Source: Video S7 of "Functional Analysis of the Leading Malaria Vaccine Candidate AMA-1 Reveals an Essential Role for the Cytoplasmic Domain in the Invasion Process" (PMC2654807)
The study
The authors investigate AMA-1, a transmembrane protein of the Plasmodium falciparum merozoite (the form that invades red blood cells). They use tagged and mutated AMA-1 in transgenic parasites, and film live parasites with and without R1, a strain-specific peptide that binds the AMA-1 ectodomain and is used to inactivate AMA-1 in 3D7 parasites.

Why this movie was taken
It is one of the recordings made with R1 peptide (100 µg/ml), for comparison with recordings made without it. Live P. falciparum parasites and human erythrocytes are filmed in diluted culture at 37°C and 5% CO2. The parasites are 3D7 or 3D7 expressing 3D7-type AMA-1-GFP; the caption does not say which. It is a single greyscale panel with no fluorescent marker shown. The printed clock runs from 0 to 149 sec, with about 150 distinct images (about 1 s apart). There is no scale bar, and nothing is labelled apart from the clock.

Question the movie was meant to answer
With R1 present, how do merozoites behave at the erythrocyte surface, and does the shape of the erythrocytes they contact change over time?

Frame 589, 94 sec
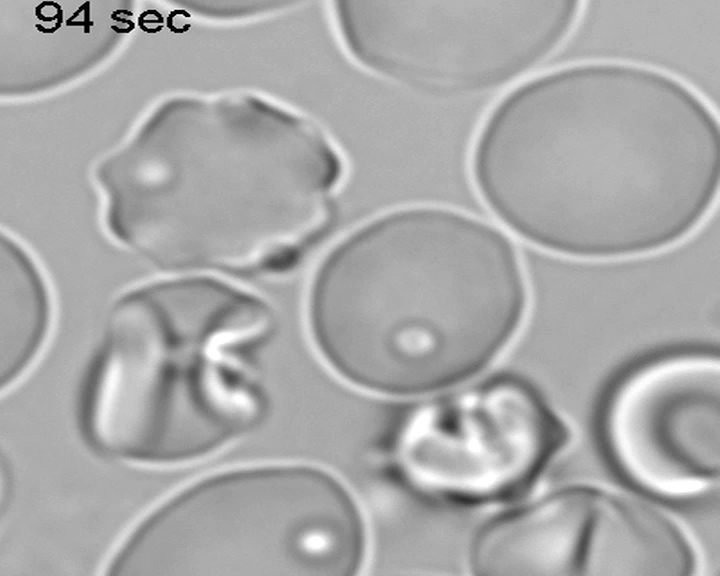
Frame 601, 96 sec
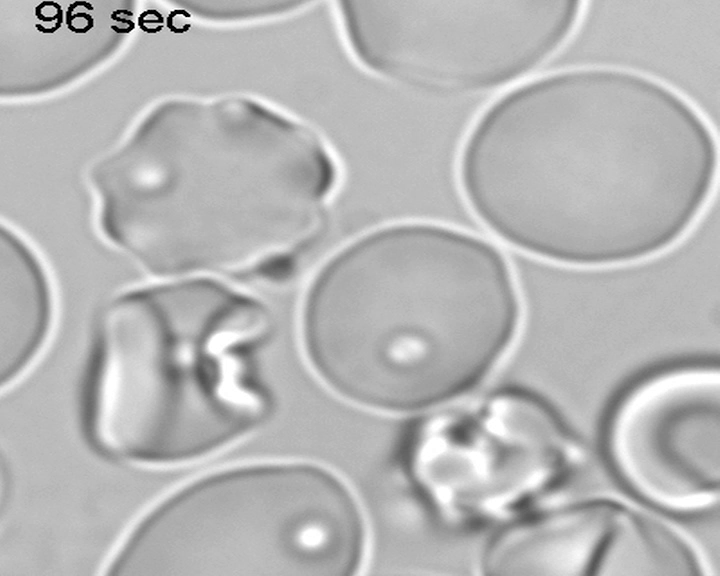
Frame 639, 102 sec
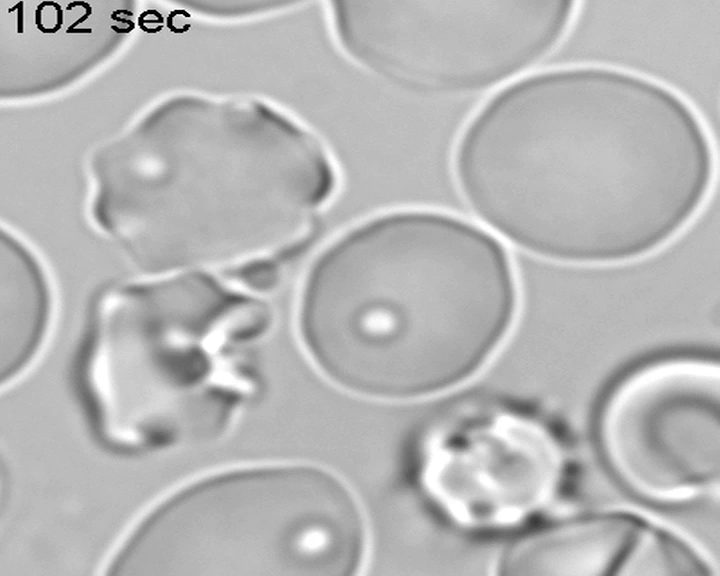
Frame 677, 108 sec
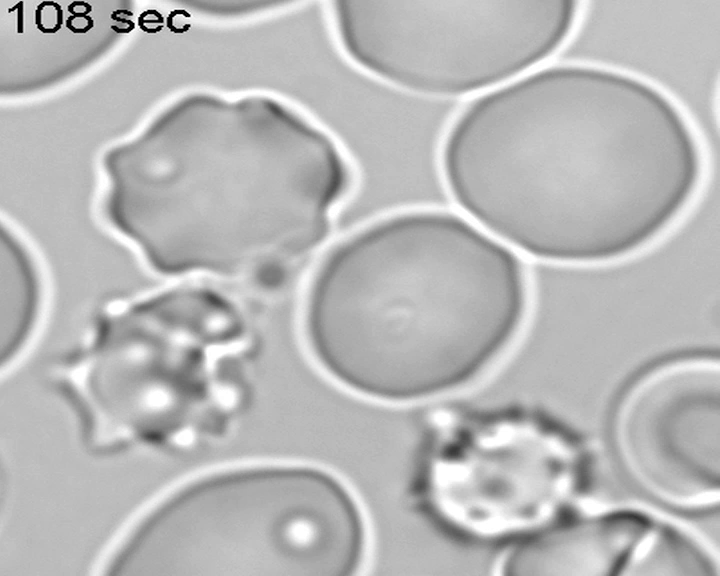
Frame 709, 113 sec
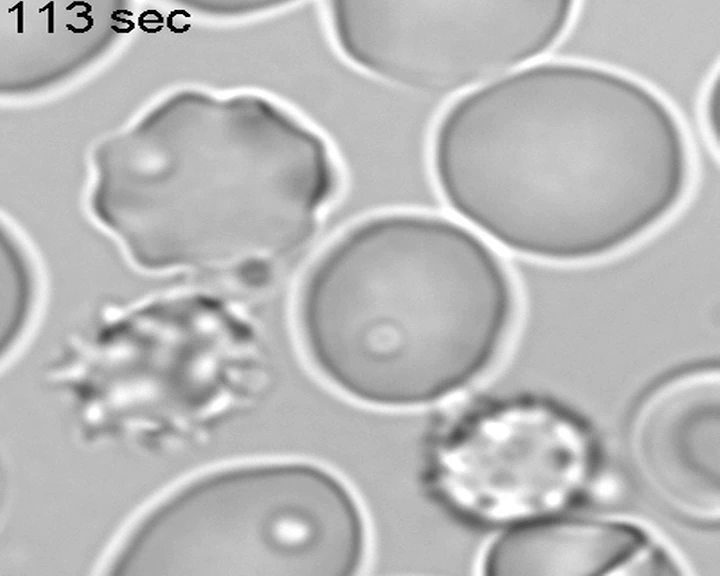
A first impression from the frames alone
The remnant of the cleft seems to become the dark base of an externally held, stretching body. Seen: the dark pocket among the lobes at 94-96 sec shrinks to a dark spot near the margin by 102 sec. From 106-108 sec a bright body sits directly outside a dark spot in that area. At 123-136 sec this is a round, pale particle on a dark patch, and by 144-149 sec it is drawn out away from the host but still joined to it. Inference: the merozoite that lay in the groove may have been folded in, re-exposed as the cell rounded up, and left attached outside at the original engagement site. That would argue against hidden entry on this host and suggest a durable attachment without a productive junction. A vesicle or large spicule shed by the crenated cell is the main alternative. The notes describe the pocket and the body separately and do not link them.

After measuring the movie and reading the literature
Blocked malaria parasite stays stuck outside its host
In one film with AMA-1 blocked, both red blood cells that folded around a parasite and then turned round and spiky (2 of 2) ended with a parasite-sized body still attached outside, a sequence the authors' own supplementary figure already follows with arrows.

The first reader proposed that the dark pocket in the lower erythrocyte's cleft becomes the dark base of a body held outside the cell, which is then drawn out. 

The decisive test cannot be passed. One object would have to be followed through the fold, but its contents are unresolved at about 70-92 s, and my dark-spot tracker ended at the same place from two unrelated seeds. Two other parts came out against the claim. Length, aspect ratio and separation show no trend in 19 images to frame 909; a teardrop outline in the last seconds lies outside that test. And the dark base is not specific to the cleft, because a second particle on the same cell has one too. 

What is seen still favours most of the story. At 42-48 s a merozoite-sized ring sits in a dent on this margin. The cell folds there, with a ringed object in the fold at 66-68 s. At 94-95 s a dark pocket lies in the same quadrant; an arch then appears outside it, and a bright body from about 104 s. The body measures about 36 by 22 px and stays 26.0 ± 1.6 px from the dark spot. The left cell, checked afterwards, shows a ringed object at its notch and an external body from 113 s. So 2 of 2 cells that folded and then crenated in this movie end with an external body on the folded side. 

The best explanation is that a merozoite blocked from entry was wrapped, re-exposed as the host rounded up, and stayed attached outside (about 75%). Another merozoite (about 15%) or host membrane material (about 10%) remain. That the body is a parasite, that rounding expels it, and that R1 is the cause are inferred. Hidden entry is unlikely given Figure 2A, but not excluded. 

The other R1 event (S5, with its section S6) stops before crenation, so it does not test the sequence. Movies without R1 also have particles beside crenated cells, so nothing here is shown to be specific to R1. 

The paper already follows this. Figure S6 arrows both cells through the cleft to the external body at 144 s, and the text says entry is blocked while echinocytosis occurs. Later light-sheet work shows external tethers with R1 (PMC8206130). Only the re-exposure step, in 2 cells of one movie, is left as a small description.

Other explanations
1. A different merozoite at that margin (about 15%). For: many were nearby, another sits at the lower right of the same cell, and tracking is not specific. Against: the arch appears directly over the pocket and no arriving particle was seen; the left cell repeats it. 
2. Host vesicle, spicule or tether material as the whole body (about 10%). For: pale, changing outline; external membrane tethers occur with R1 after echinocytosis (PMC8206130). Against: merozoite-sized, single, and it persists while the spicules smooth out. 
Rivals 1 and 2 and the main reading share 100%; the next two are separate questions. 
3. Real late stretching (about 15%). For: teardrop at frames 917-933 and R1 tethers in print. Against: no trend through frame 909. 
4. Hidden entry by some merozoite into this host (below 10%). For: the interior is unreadable at 65-110 s. Against: no 3D7 invasion with R1 in Figure 2A and no evident ring in the rounded host.

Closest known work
Nearest: the source paper PMC2654807 (opened), whose Figure S6 arrows the same body. 
PMC8206130 (opened, passages): light-sheet imaging with R1; merozoites trigger Ca2+ flux and echinocytosis but do not enter, and an external membrane tether between parasite and erythrocyte follows echinocytosis (three independent experiments). Same: an external attached parasite on an echinocyte with R1. Differs: 3D membrane dye and a resolved tether; the passages read do not describe release from a deep cleft. 
PMC4344246 (opened, passages): R1 or RON2 peptide leaves deformation and echinocytosis without invasion; some RON2-peptide-treated merozoites appeared embedded but made no rings. Differs: no re-exposure traced in the passages read. 
PMC11449297 (opened, passages): 20 µM R1 raised detachment force (33 ± 3 against 24 ± 2 pN), consistent with durable attachment; but AMA1 knock-out did not change it, and echinocytes were excluded. 
Left as new: only the descriptive step that the fold opens and the body is outside again as the host rounds up, in 2 cells of one movie.

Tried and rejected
Threshold segmentation of the host merged neighbouring cells; discarded. A circle fit was only approximate, so the rim-darkness comparison is rough. Dark-spot tracking with and without field-shift correction failed its control and is not used as proof of identity. Body segmentation before frame 777 merged with the neighbour's rim and was excluded; late frames 921-933 also failed to segment well. Stretching: no trend. Following the object through the fold at 70-92 s was tried and was not possible. Repeated frames were removed.

